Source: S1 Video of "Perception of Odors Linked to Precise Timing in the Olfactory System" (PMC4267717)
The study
The authors project light patterns onto the dorsal olfactory bulb of head-fixed Thy1-ChR2 mice, whose mitral/tufted cells are light-activated, and test in a go/no-go task whether the mice can tell apart patterns that differ only in timing.

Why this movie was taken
It shows the two stimuli of the playback experiment. Left ("S+: dynamic", rewarded): calcium response of the dorsal bulb of an awake GCaMP3-EMX mouse to one sniff of ethyl butyrate, imaged at 25 fps, filtered, deconvolved, masked outside the optical window, smoothed and resampled to 27 frames at 60 fps. Right ("S-: static", unrewarded): control computed from the left movie, a single time-integrated image that is switched on and off, with each pixel's summed brightness matched to the left. Grey level is dF/F (bar 0 to about 0.055, i.e. 5.5%); axes are pixels (256×256). Playback is slowed 4×; no clock or length scale is printed, and the anatomical orientation is not labelled.

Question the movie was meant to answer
How does the signal in each panel vary over space and time, and how do the two stimuli compare?

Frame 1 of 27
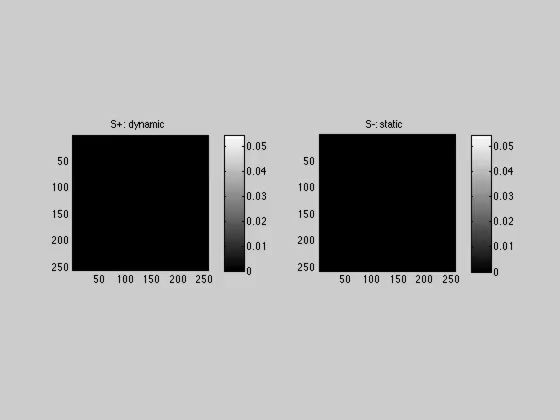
The dorsal olfactory bulb turns each sniff into a pattern of activity across glomeruli. Sensory neurons carrying the same odorant receptor converge on the same few glomeruli, where they excite the apical dendrites of mitral and tufted cells, the bulb's output neurons. Local inhibitory circuits reshape that output. In other work, glomeruli respond to one inhalation at different delays, which depend on odorant arrival, receptor affinity and concentration, so an odour could be coded by when glomeruli activate as well as by which ones do. GCaMP3 in the EMX line probably reports mainly mitral/tufted calcium, summed over many dendrites and cell bodies.

The experiment will replay this response as light onto ChR2-expressing mitral/tufted cells. The dynamic pattern keeps the timing across about 450 ms of real time. The static pattern keeps each location's total signal but removes differences in timing between locations, so a mouse that tells them apart should need temporal information.

At this moment the bulb shows no odour-evoked calcium rise, as the dynamic panel sits at zero dF/F throughout, and the static image is still off. This is a baseline rather than silence: mitral cells generally fire spontaneously, and dF/F, filtering and masking would hide steady activity.

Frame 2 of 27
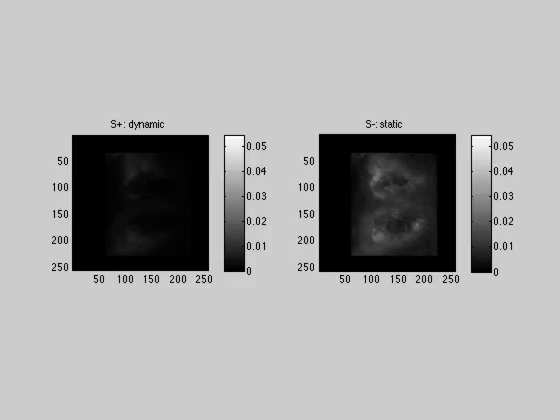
Mitral/tufted cells in the dorsal bulb are beginning to respond to the sniff, and they do so unevenly. In the dynamic panel calcium rises weakly, to about 0.8% dF/F at most, in two domains that are probably the left and right bulbs. It is strongest toward the same end of both, while their centres stay near baseline. The earliest zones may receive the odorant sooner or hold more sensitive receptors. One playback frame is about 17 ms, shorter than the 40 ms camera interval, so this first step is partly interpolated.

The static control is already fully on, because it is the time-integrated response rather than a live one. It shows where activity will add up: an irregular ring around a weak centre in each bulb, with compact foci near 2-2.5% that probably correspond to strongly driven glomeruli or small clusters. The foci at the far end of one ring are barely active in the dynamic panel, which hints that they respond later. For a mouse, the stimuli already differ in how abruptly they recruit cells.

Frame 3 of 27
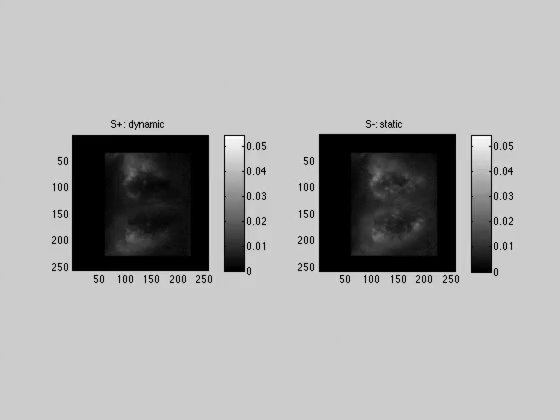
Mitral/tufted cells in the first-recruited zones are now being driven harder. Calcium there climbs within one playback step from about 0.8% to roughly 2.2-2.4% dF/F at the strongest spots. The rise builds almost exactly where it began, at one end of each bulb and along the flank facing away from the other bulb. This could be local recruitment, but interpolation between two camera frames would also make a pattern brighten in place, so a fast travelling wave is not excluded. The similar, roughly mirrored layout supports reading the domains as left and right bulbs, whose receptor maps are known to be approximately symmetric.

Compact foci now stand out from the haze, probably glomeruli with strong, early sensory input; the haze may combine scattered light with calcium in surrounding dendrites and cell bodies. The centres stay weak, perhaps because their receptors bind ethyl butyrate poorly or inhibition limits them.

The far-end foci in the unchanged static pattern still lack a matching dynamic response, strengthening the case for a later response there.

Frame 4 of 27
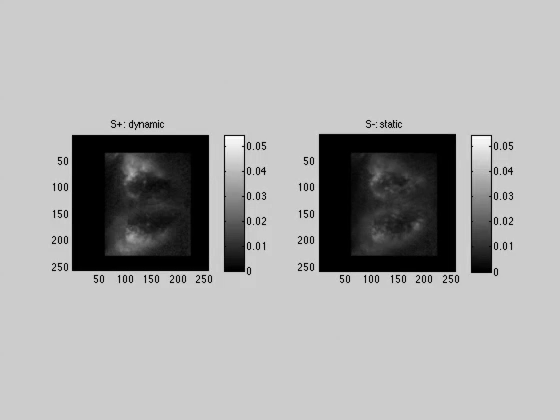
Mitral/tufted cells in the early zones are still being driven harder: the strongest spots gain another 1.3-1.4 percentage points within one playback step, to about 3.6-3.8% dF/F, almost as large a gain as in the step before. Because the movie is deconvolved, this rise probably reflects growing spike and synaptic drive more than calcium piling up from earlier activity. Sensory input is probably still building during the inhalation, and inhibition has not yet capped it.

The layout hardly changes as it strengthens. The near end and outer flank of both bulbs lead, and the centres stay weak apart from a few small spots. Calcium at the far-end foci has begun to rise, but only to about 0.5%, a fifth of its level in the leading zones or less, so the foci still do not stand out.

The early zones now exceed their level in the unchanged static pattern by about half, because that pattern spreads the same total evenly over the time it is on. The dynamic stimulus will therefore drive these cells harder at this moment, and the far-end cells less.

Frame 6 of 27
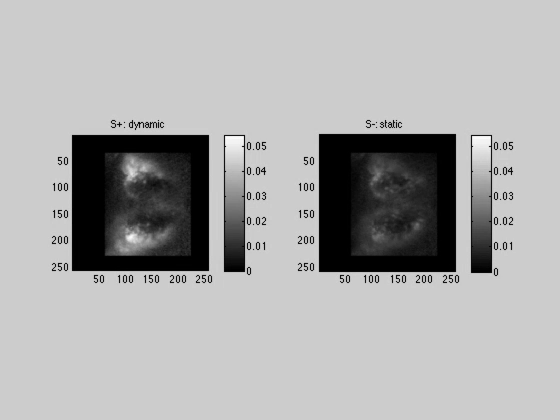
Mitral/tufted cells in the early zones are still being driven harder, but the rise is slowing. The strongest focus, on the outer flank of one bulb, reaches about 5.4% dF/F, yet it gains less per playback step than just before, and the early zone of the other bulb is already levelling off near 3.5%. Receptor input may be approaching its maximum while feedforward and feedback inhibition catch up. These 33 ms are still shorter than one camera interval, so the exact shape of the slowdown is uncertain.

The response is also broadening. Calcium now rises along the outer flanks toward the far end, most clearly in the bulb with the strongest focus, and faintly between the bulbs. Around the far-end foci of the static pattern it has doubled to about 1.2%, although they do not yet stand out from the flank. This fits slower recruitment of glomeruli with weaker or later input, although scattered light from the strong zones could add to it. The centres remain weak.

The static image is unchanged, so in the early zones the dynamic stimulus is now more than twice as strong, concentrating its drive into a brief period.

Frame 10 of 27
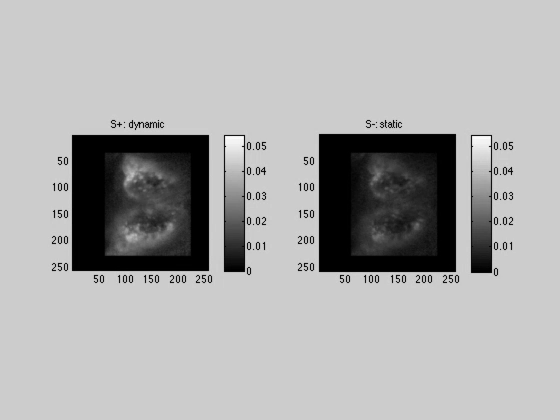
Mitral/tufted activity is shifting from early to late glomeruli. Over about 67 ms the outer-flank zones peak, at nearly 5.5% dF/F about 17 ms into the interval, and then weaken, the strongest focus falling to about 4%. The near-end rim of the other bulb does not share this fall: it holds near 3.4% and is now as bright as the declining focus. Meanwhile the far-end foci stand out at roughly 2.5-3%, clearest in the bulb with the strongest focus, and small spots appear around both weak centres. Calcium also rises along the flanks facing the other bulb, closing each ring.

Opposite changes in different places weaken scattered light as the main explanation, since scatter should fade with its source. The far-end foci have climbed steadily since the first steps, so they are slower to build rather than silent and then switched on. The late glomeruli probably have less sensitive receptors or receive odorant later, while inhibition or declining receptor input may curb the early ones. Deconvolution should limit slow indicator decay, but imperfectly.

The dynamic layout now closely resembles the unchanged static ring, only stronger almost everywhere. What the static stimulus lacks is the order in which the ring was assembled.

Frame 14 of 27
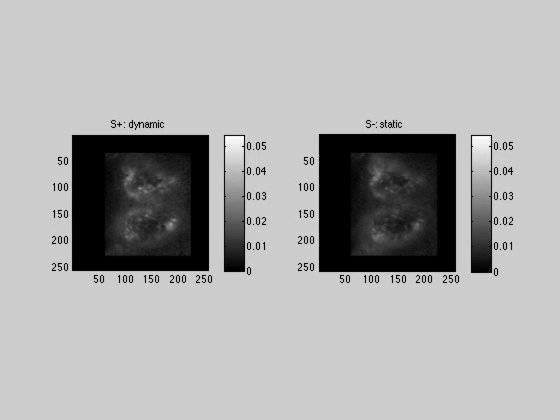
Late-responding mitral/tufted cells now dominate, mainly because the early ones are shutting down. Over about 67 ms, calcium along the outer flanks falls steadily to roughly 1% dF/F, and the formerly strongest focus drops from about 4% to 2%. The far-end foci of the same bulb instead rise to their maximum of about 3.5% halfway through the interval, then ease to 3.2%, becoming its strongest sites and reversing the earlier ranking. They peak about 80 ms after the early focus did. The foci along the other bulb's inward-facing flank peak at about the same time as the far-end ones, and together with part of its near-end rim they outlast the outer flank.

Early glomeruli are probably losing receptor input as inhalation ends, or are being held down by inhibition from granule and periglomerular cells. Late ones may have slower or longer-lasting input. The broad haze fades faster than the compact foci, so it is not simply light scattered from those surviving foci.

The static image is unchanged. Early zones in the dynamic pattern have fallen to about its level or below, while the late foci exceed it, so drive has moved between cell groups.

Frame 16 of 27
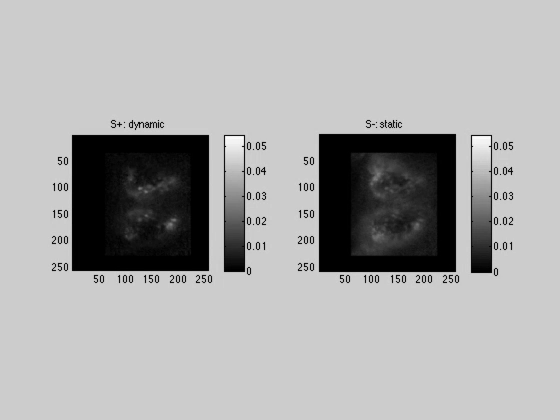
Mitral/tufted drive is narrowing to a few late glomeruli as the early zones drop out. Over about 33 ms, calcium along both outer flanks falls to about 0.3-0.4% dF/F and the near-end rim more than halves. The far-end foci of one bulb weaken only modestly, to roughly 2.6%, and a chain of small foci along the other bulb's inward-facing flank also persists. The late cells are therefore outlasting the early ones rather than still gaining strength.

If these domains are the two bulbs, inward-facing means medial, so activity has moved from lateral toward medial and far-end sites. In other work, sensory input to the dorsal mouse bulb usually spreads from posterior to anterior, and another ester, methyl valerate, drove posterior-lateral glomeruli sooner than anterior-medial ones, which was linked to receptor zones and airflow in the nose [PMC6768483]. By that comparison the far end is probably anterior, though nothing in the movie labels it. Receptor sensitivity and inhibition remain alternatives. Filtering and deconvolution may exaggerate the fall to baseline.

The unchanged static pattern now exceeds the dynamic one across the early zones, so it would keep driving cells that the dynamic stimulus has nearly released.

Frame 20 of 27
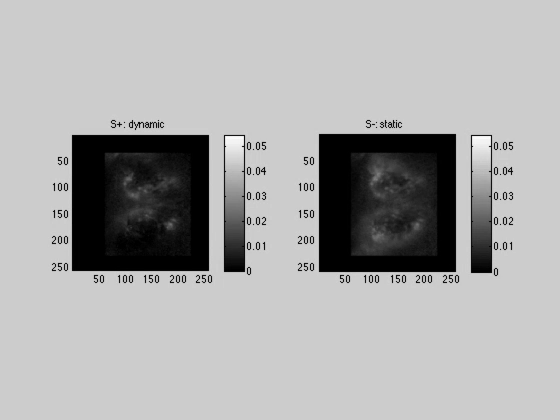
The mitral/tufted response is no longer simply narrowing: the late sites decline while weak activity returns elsewhere, mainly in one bulb. Over about 67 ms, the dominant far-end foci fall from roughly 2.6% to 2.3% dF/F, and the bead-like chain along the other bulb's inward-facing flank becomes dimmer and less distinct. In that second bulb the near-end rim, which had faded, climbs back to about 1.5-2%, and haze returns around it and between the bulbs. The first bulb's inward-facing flank brightens only slightly, and its near-end outer flank instead drops to baseline.

A second, weaker phase of drive could come from release from inhibition, lingering odorant or the start of another inhalation. However, a new sniff should probably re-engage both bulbs' early zones, as the first did. The compact foci barely shift, which argues against sideways brain movement. The brightening also appears at the window's lateral margin, away from the ring of foci, which suggests that part of it is a diffuse or processing-related fluctuation, so I would not call this a second response yet.

The static pattern stays unchanged, without this late redistribution.

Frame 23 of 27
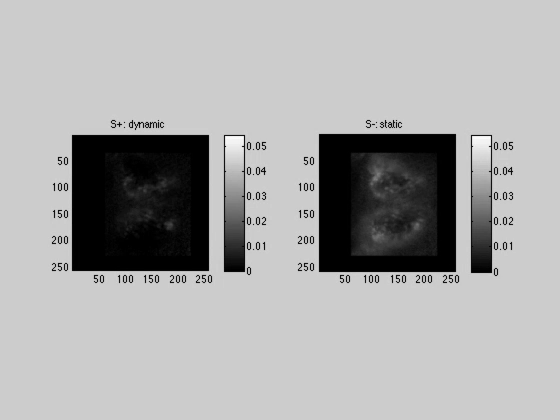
Mitral/tufted drive is now draining from the whole dorsal bulb, and the brief return of activity has not grown into a second response. The pattern hardly changes at first, then fades quickly within the 50 ms interval. The second bulb's near-end rim drops from about 1.5-2% to 0.6-1% dF/F and the haze between the bulbs falls by half. A new inhalation should probably have kept building, as the first did, so a short rebound from inhibition or a processing artefact now seems likelier.

The late glomeruli again outlast the rest: the first bulb's far-end focus remains the strongest site, though only at roughly 1-1.5%, and the other bulb's inward-facing chain is still faintly visible. The zones that led the response now sit at the floor of the scale, darker than the tissue around them. They may be suppressed below their resting level by inhibition, but filtering and deconvolution can also undershoot after a large response, and the scale hides anything below zero.

The unchanged static pattern now exceeds the dynamic one everywhere, so it would still be driving cells that the dynamic stimulus is releasing.

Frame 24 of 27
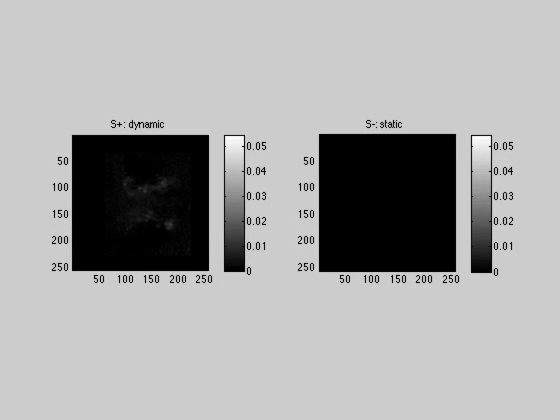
Late-responding mitral/tufted cells are still weakly active as the sniff response runs down. Within this one playback step (about 17 ms), the remaining haze and the second bulb's near-end rim lose about half their signal, while the first bulb's far-end focus loses only about a fifth. That focus and the chain along the other bulb's inward-facing flank persist with spots at roughly 1% dF/F, and both outer flanks stay at baseline. The late cells are probably losing the last of their receptor input, although imperfect deconvolution could lengthen this tail.

The static pattern has switched off everywhere at once, as designed, which says nothing about the bulb's own decay. In the ChR2 mouse, its light-driven cells would lose their drive together, whereas the dynamic pattern releases them group by group. The static pattern was on for about 370 ms and ends before the dynamic one. Mice could therefore use the abrupt onset or offset as well as recruitment order.

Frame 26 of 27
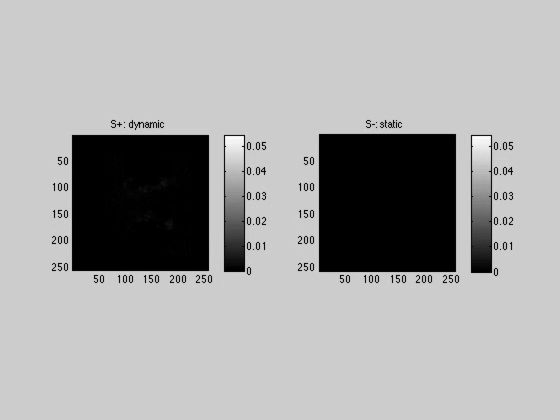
The late mitral/tufted cells have almost stopped responding, bringing the dorsal bulb close to its pre-sniff baseline. Over about 33 ms, the brightest spots of the first bulb's far-end focus and the other bulb's inward-facing chain fade from roughly 1% to about 0.4% dF/F, with no new site recruited. Near-baseline dF/F need not mean silence, since ongoing firing would be hidden.

Every region is dimming, but not equally: the late foci keep about a quarter to a third of the signal they had 33 ms ago, the faint haze only about a tenth. The late glomeruli thus remain the last to fade, as they have since the handover. Sensory input is probably ending. However, resampling can taper the end of a clip toward zero, and filtering can distort such small signals, so the speed of this final decline may not be biological.

The static pattern stays off, so ChR2-expressing cells would now receive almost no drive from either stimulus. The ordered recruitment seen earlier remains the dynamic pattern's more secure biological feature.

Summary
Each glomerulus gathers sensory axons carrying one receptor type and drives its own mitral/tufted cells, with local inhibition shaping their output. GCaMP3 here probably reports the summed activity of those cells. Times count real time from frame 1, at about 17 ms per frame.

The bulb starts at baseline (0 ms). Near-end and outer-flank zones of both presumed bulbs rise first, reaching about 3.6-3.8% dF/F by 50 ms and peaking near 5.5% in one bulb at 100 ms. By 150 ms the outer flanks are weakening, one near-end rim holds, and far-end and inward-facing foci stand out. These rise more slowly and peak near 180 ms, the far-end foci at about 3.5%. By 217 ms the late foci dominate, mainly because the early zones have faded. The near-end rim returns weakly around 317 ms without developing into a second response. By 417 ms only faint late foci remain, although resampling may have shaped this final fade. Odorant arrival, receptor sensitivity and inhibition could all produce the sequence; the movie cannot separate them.

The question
The movie answers this clearly for the stimuli. The dynamic signal changes in both space and time: near-end and outer-flank zones lead (frames 2-7), a handover follows (frames 8-14), and late foci outlast the rest (frames 16-26). The static signal varies in space only. It appears at once in frame 2, stays constant, and is off by frame 24. Summed over the movie, the two stimuli match within about 1% overall and closely from place to place. They therefore share an integrated layout, but the dynamic stimulus has higher, briefer peaks (more than twice the static level in the early zones), ordered recruitment and a gradual onset and offset. The movie does not show whether mice discriminate them, or by which cue.

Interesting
1. Activity moves from outer and near-end zones toward inward-facing and far-end foci in both bulbs, with peaks about 80 ms apart. In other work, sensory input for another ester reached posterior-lateral glomeruli before anterior-medial ones [PMC6768483], so the far end is probably anterior. The cause could be odorant arrival across the nasal epithelium or receptor sensitivity. I am confident of the order, but not of the cause or the anatomical labels. Varying concentration and airflow, with faster imaging and sniff recording, would test this.

2. The late response is asymmetric: one bulb keeps a strong far-end cluster, while the other keeps a near-end rim that briefly returns (frames 14-20). This might reflect unequal nostril airflow or inhibitory rebound. Sideways movement is unlikely, as the foci barely shift, but brightening at the window's margin leaves a processing effect possible. My confidence is low from one sniff. Repeated sniffs, alternate nostril block and odour-free controls would help.

3. Both centres stay weak beside active rims, with only small spots appearing later. Poorly tuned receptors or inhibition could explain this, but the straight edge of one dark centre suggests a possible processing or compression effect. I am moderately sure of the weakness, not its cause. Raw movies, other odorants and local GABA blockade would test it.

